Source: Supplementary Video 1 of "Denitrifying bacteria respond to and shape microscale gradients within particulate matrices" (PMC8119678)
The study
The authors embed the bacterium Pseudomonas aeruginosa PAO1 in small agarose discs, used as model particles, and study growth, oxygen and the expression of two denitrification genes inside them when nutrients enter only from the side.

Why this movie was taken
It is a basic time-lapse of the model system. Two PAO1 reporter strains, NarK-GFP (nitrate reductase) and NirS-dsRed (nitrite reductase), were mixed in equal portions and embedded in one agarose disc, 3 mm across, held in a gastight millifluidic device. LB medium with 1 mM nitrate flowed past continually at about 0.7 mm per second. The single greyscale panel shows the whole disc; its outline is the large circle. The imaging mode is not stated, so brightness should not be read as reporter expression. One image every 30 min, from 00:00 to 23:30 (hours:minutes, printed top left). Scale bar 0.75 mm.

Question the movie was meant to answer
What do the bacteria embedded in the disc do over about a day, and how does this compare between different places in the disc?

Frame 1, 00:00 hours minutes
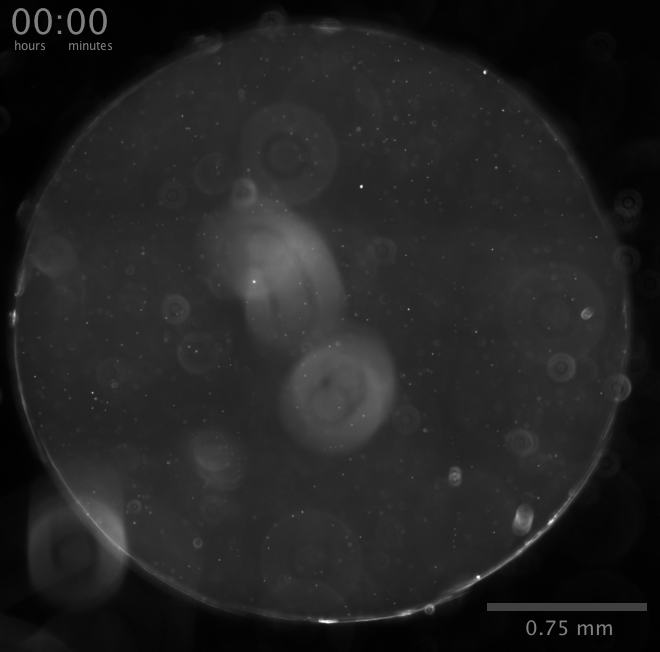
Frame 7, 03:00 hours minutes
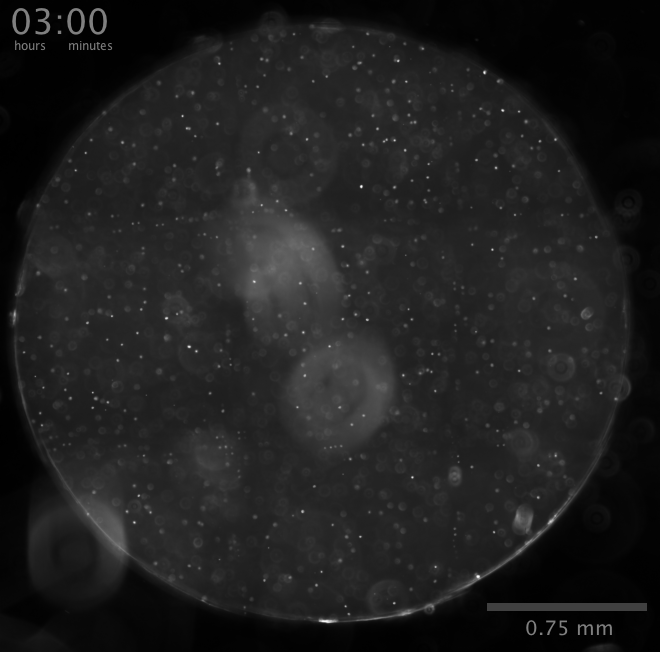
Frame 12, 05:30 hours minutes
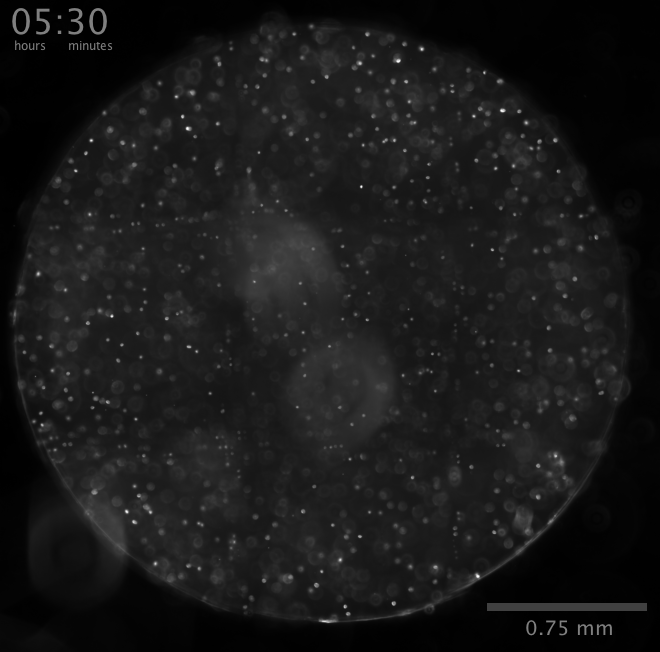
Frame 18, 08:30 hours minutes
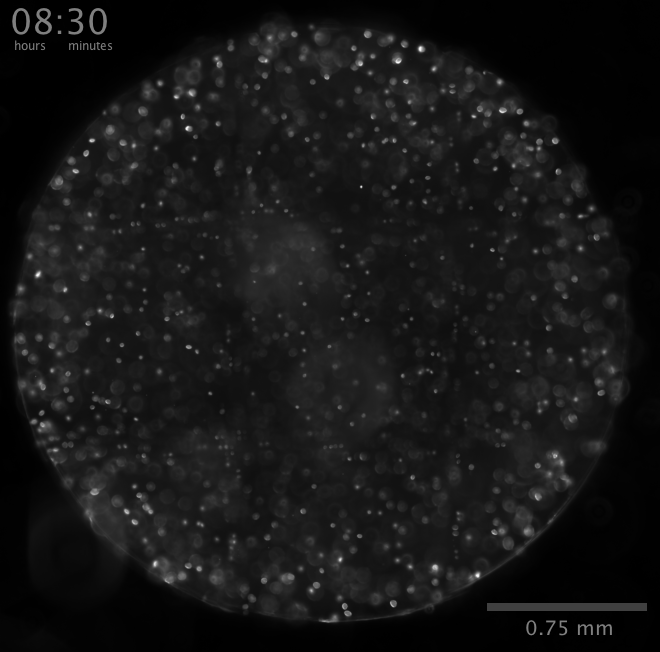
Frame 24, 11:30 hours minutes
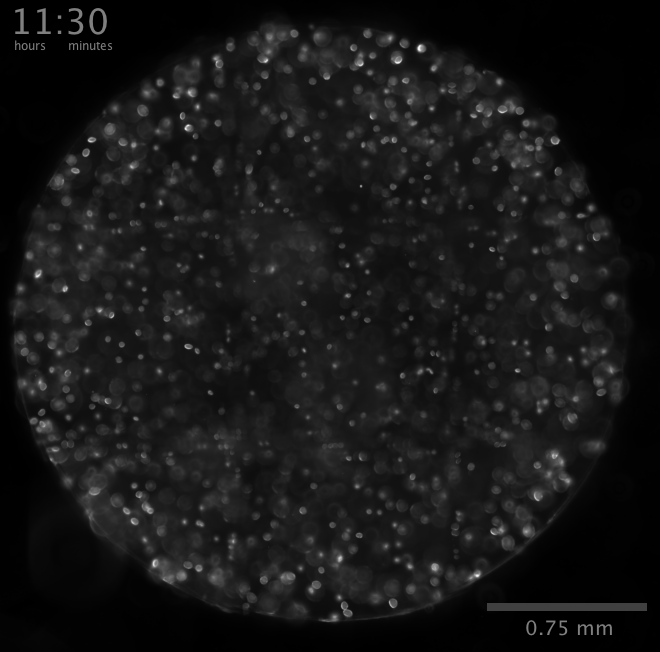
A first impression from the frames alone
Interior growth stalls from the centre outward, then resumes after about three hours. Frames: colonies emerge together at all depths. Central ones then stop brightening at about 03:30 and deeper zones follow by about 05:00, while the rim continues. From about 06:30 to 07:00 interior colonies send more light again, and they are clearly wider by 11:30. Knowledge: PAO1 prefers oxygen and can respire nitrate when oxygen runs out. Inference: this looks like a spatial diauxie, in which oxygen is withdrawn from the core and cells need time to build the denitrification machinery. The pause would then record the switching lag in place. Other options are slow growth on fermented arginine, a renewed carbon supply, or growth masked by the falling brightness.

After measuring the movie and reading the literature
Disc-centre bacteria slow early, then brighten again
In one gel disc, colonies near the centre stop getting brighter after about three and a half hours and brighten again after about six and a half, but their width shows that they kept growing slowly, so part of the apparent pause is lost light and a true stop in growth is not shown.

A stop in growth followed by a restart is not established here: the tests that would show it (oxygen, reporter, no nitrate) are absent, and colony size speaks against it. What is seen, in one disc, is a depth-ordered slowing and a dip in brightness near the centre.

Colonies of P. aeruginosa begin together. Their light doubles about 0.6 times per hour at every depth until 3 h. Beyond 0.8 mm from the wall it stops rising at about 3.5 h and rises again from about 6.5 h; about 72 of 77 core colonies speed up, against about 5 of 103 in the outer 0.1-0.3 mm. Slowing spreads outward: the normalised rate drops below 0.35 doublings/h at 3.75 h in the core, 4.75 h at 0.5-0.6 mm and 7.25 h at 0.1-0.2 mm.

This is not a clean view of growth. Things that cannot grow (specks, wall glints, haze, a blob outside the disc) fade through the same hours, interior references to about 0.69 of their 3-h value by 6.5 h. Corrected by any of seven references, the core still grew at 0.05-0.24 doublings/h during the 'stall'. The later core acceleration survives each reference, but ranges from +0.06 to +0.34 and covers 68-96% of colonies; at mid-depth even its sign varies. Shallow dips near 8 h also appear further out.

Width is indifferent to lamp brightness. Core colonies (58 stacked) kept widening between 3.5 and 6.5 h, at about a quarter of the rim's pace in pixels. With blur modelled, core volume grew at about 0.6-0.7 of the rim's rate and did not measurably change afterwards (0.07 [-0.02, 0.19] or 0.00 [-0.12, 0.12]). These sizes lie close to the blur limit, so a brief pause is not excluded.

Oxygen is the likely cause of the slowing, by inference only. The paper's sensors show oxygen vanishing from core to rim in other discs, though after about 7 h at the earliest, which is later than here. Core growth on 1 mM nitrate is plausible, since more nitrate gave larger core colonies. A switching lag is a step further: such lags are known from batch cultures (PMC4222654), but a plain shift to slower growth fits the widths at least as well.

The paper describes outward anoxia and slowed core colonies; its radii start at 16 h and show no pause and restart. A decisive repeat would combine sharper colony volumes with oxygen sensors, with and without nitrate.

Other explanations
These overlap, so the probabilities need not sum to 1.
1. Light loss hiding uninterrupted fast core growth. For: all references fade. Against: core width gains about a quarter of the rim's px/h, and core rates drop with all 7 references. As sole cause 0.1; as a contributor 0.9.
2. Oxygen limitation without a lag: one shift to slower steady growth. For: core volume rate unchanged between 4-6.5 and 6.5-10 h. Against: normalised core light speeds up with all 7 references. 0.5.
3. Denitrification switching lag. For: 2-3 h brightness dip, strongest in the core. Against: no recovery in size; size of the dip depends on the reference; smaller later dips also outside the core; no oxygen, reporter or no-nitrate control. 0.25.
4. Carbon or amino-acid diauxie, or slow arginine/pyruvate metabolism: also moves inside out; untested. LB carbon greatly exceeds oxygen. 0.15.
5. Global event (temperature, gain, focus) at 6.5-7 h. Against: references show no step and outer colonies decelerate in raw light. 0.05.
6. Optical change as colonies become resolved rings (visible from about 9 h) may add to the apparent recovery; not excluded.

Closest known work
Nearest: PMC4222654 (opened). It describes diauxic lags of little or no growth, 4-30 h, in batch cultures of several denitrifiers after oxygen removal, and explains them by few cells switching. Same kind of event; batch culture, not spatial, not PAO1 colonies.
PMC8119678 (source, opened): same system; outward anoxia, then denitrification, slowed core colonies; no single-colony growth traces and no recovery.
PMC5818519 (opened): alginate beads; nitrate allows growth in anoxic beads, none without it; 24 and 48 h snapshots.
PMC5394317 (opened): deeper growth with nitrate; no continuous single-colony traces in the passages read.
PMC9769529 (opened): bead interior already anoxic at 4 h at the highest inoculum, so early anoxia is possible; no nitrate supplied.
PMC4208399 (opened): PAO1 anoxic growth in LB with 0-1 mM nitrate.
PMC9123002: abstract only.
Left as new: only the depth-resolved, colony-by-colony brightness dip in a matrix; its meaning is untested.

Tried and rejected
First circle fit was too small; refitted. A first multi-reference test failed through clipping of small ratios (zeros) and was repeated. Volumes from single-colony sigma were too sensitive to assumed blur; replaced by stacked images with simulated spheres. Drift: whole-disc shift under 0.5 px over the period. Saturation: median colony peak about 60-140 of 255. One averaged reference was replaced by testing each separately, because they disagree. An earlier wording, that the outer disc never dips and recovers, was withdrawn: normalised rates at 0.1-0.4 mm have a shallow minimum near 8.25 h.

